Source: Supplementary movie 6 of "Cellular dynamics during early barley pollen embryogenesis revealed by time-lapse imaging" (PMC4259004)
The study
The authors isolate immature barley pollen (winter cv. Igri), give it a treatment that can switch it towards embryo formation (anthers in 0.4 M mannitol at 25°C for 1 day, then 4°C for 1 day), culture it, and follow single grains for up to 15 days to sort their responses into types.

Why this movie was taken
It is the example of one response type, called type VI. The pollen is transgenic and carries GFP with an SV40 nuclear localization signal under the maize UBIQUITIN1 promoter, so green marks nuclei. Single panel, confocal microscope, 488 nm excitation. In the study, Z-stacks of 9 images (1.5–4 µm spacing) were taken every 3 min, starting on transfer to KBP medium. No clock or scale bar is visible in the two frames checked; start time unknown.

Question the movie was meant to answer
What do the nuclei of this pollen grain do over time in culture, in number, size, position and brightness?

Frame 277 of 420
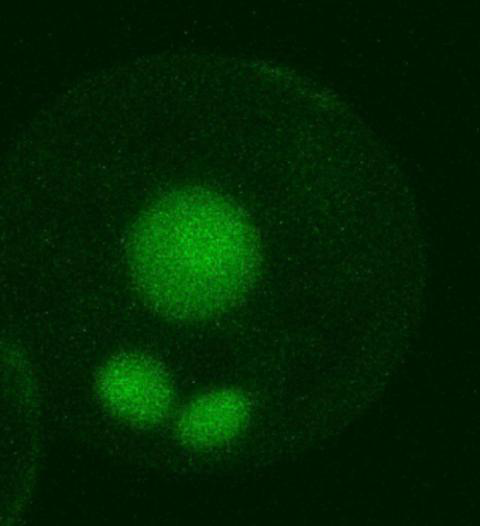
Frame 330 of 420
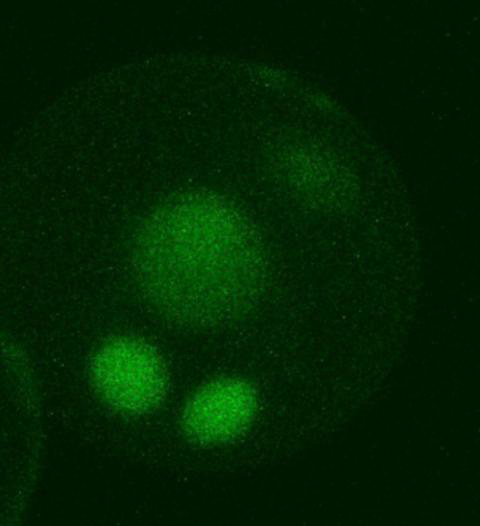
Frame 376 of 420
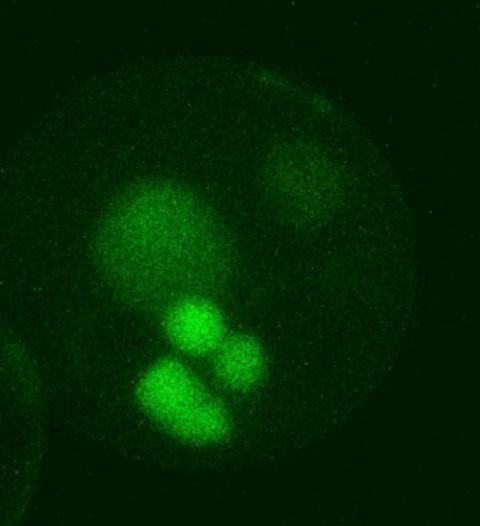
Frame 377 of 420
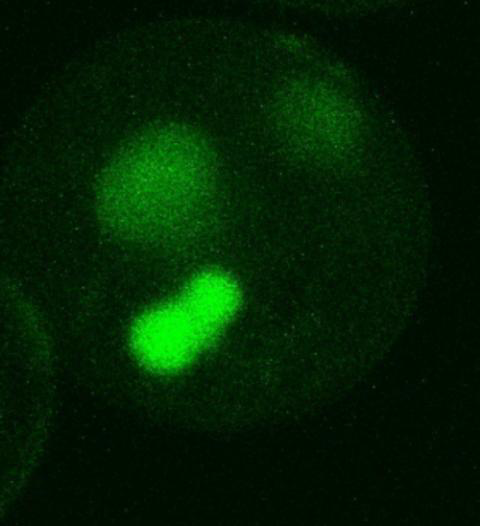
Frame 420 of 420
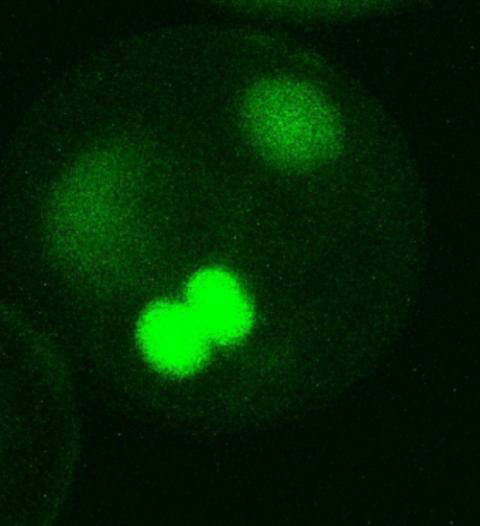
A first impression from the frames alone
The generative-like pair divides again in step, with merging GFP hazes: possibly one coenocytic generative domain. Seen: both envelopes open between frames 345 and 346. The two hazes join into a crescent by frame 348 but do not fill the grain, and four small nuclei follow. Known: a generative cell normally makes two sperm that do not divide. Inference: synchrony and joined hazes suggest both nuclei share one cytoplasm still sealed from the vegetative one, so nuclei may multiply without walls. Overlap in depth or independently matched cycles could look the same.

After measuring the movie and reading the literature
Small pollen nuclei divide together, as already reported
In one cultured barley pollen grain, the two small nuclei of the generative-like cell divide together inside a closed pocket; the original paper already reports this, and the merging glow does not prove that they share one cell, because two visibly walled neighbours in another movie look much the same.

What cannot be settled comes first. Deciding whether two nuclei share a cell needs a membrane marker, photobleaching or the original Z-stacks, and none is available. The one test of specificity that could be run, whether hazes also join across a wall, came out against the claim.

Normal pollen makes a generative cell that divides once, into two sperm. In this single stressed barley grain the generative-like cell has already divided by about frame 186, and its two nuclei then divide again.

The observation holds, as 1 event in 1 grain. Both nuclei lose their outline in the same step, frames 345 to 346, within about six minutes on the figure's clock. Two clouds of released GFP first stay distinct and then connect: the best path between them rises from about 0.15 of the weaker peak to 0.53, then 0.83 and 0.86. Five of five distant cytoplasmic regions stay flat, whereas the same regions react when the vegetative nucleus opens at frame 166. Not everything fits perfect sealing: the left edge of the pocket brightens slightly, and the pocket window loses 11% of its signal at opening, through spread, depth or a small leak. Upper and lower pairs of nuclei form by frame 351, and four lobes are distinct by 373-376.

The interpretation is half supported. A generative domain closed off from the vegetative cytoplasm fits the data well. A shared cytoplasm is untested. In movie 8, two cells with a wall marked by the authors (Figure 6K) divide one frame apart and their hazes also meet, with a path ratio of 0.84 after a baseline of 0.50. The paper also reports synchronised mitoses in embryogenic type I and IV grains. Neither synchrony nor touching hazes therefore separates one coenocyte from two neighbouring cells. Two peaks persist for two frames, which mildly favours partition or retention near the spindles, and starch hides the pocket in DIC. I put shared cytoplasm near 50% and twin cells near 45%.

The paper already contains the finding. Its text describes two successive symmetric and synchronized divisions within the original boundary, Figure 5G-H shows this event with its joined haze, and Figure 9R-S draws free nuclei in one generative cell. Five of 70 grains were placed in this type; only one is available as a movie, and 0 of 4 other movies opened show such a division in the frames sampled. The authors doubt that these cells contribute to embryos.

Seven title-and-abstract searches found nothing closer, but older generative-cell literature was only partly reachable. Interest is low.

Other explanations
1. Two daughter cells with a thin wall or membrane between them, in step through common history or plasmodesmata, hazes overlapping in depth or blur: about 45%. For: movie 8 control (1 of 1); synchronised mitoses reported in embryogenic type I and IV grains; two peaks at 346-347. Against: same-frame opening here versus one frame apart in movie 8 (a weak difference, one event each); no wall is seen, but starch hides the pocket in DIC (Fig 5F-H).
2. Focus or display artefact: below 3%; distant regions are steady, though the 11% dip in the pocket could partly be depth.
3. Fragmentation or death rather than mitosis: below 3%; four nuclei re-form with rising signal.
4. Leak of GFP into vegetative cytoplasm: below 10%; 5 of 5 distant regions flat, but the left edge rises slightly and the pocket loses 11%.

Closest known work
PMC4259004 (opened; nearest): same grain, same event, synchrony, containment, and a drawing of free nuclei; it differs only in not using merged hazes as an argument. Nothing is left as new except that weak argument. PMC11843592 (opened, passages): Brassica time-lapse; one or more generative-like cells sometimes express embryo markers but do not contribute further; mentions earlier reports of embryos from the generative cell; no in-step coenocytic division in the passages read. PMC8777211 (opened, word search for generative cell terms: no match). PMC4658426 (not opened, abstract only): abnormal walls in induced Brassica microspores.

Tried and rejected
Left versus right signal sums as a test of exchange: left falls 556 to 428, right rises 523 to 754 between 346 and 351, but the nuclei move across the dividing line, so this is not evidence of flow. Peak balance as a test of sharing: left/right is 1.10 before, 1.15 at 346, 1.07 at 348, 1.05 at 349; it starts too near 1 to tell sharing from no sharing. Movie 5 frames 191-192 as a wall control: hazes join and openings are one frame apart, but the wall is not clear in DIC then and the peak boxes partly picked the same nucleus, so the ratios were dropped. Fusion after frame 377: view shift and some saturation, so the two bright bodies cannot be read as fusion.

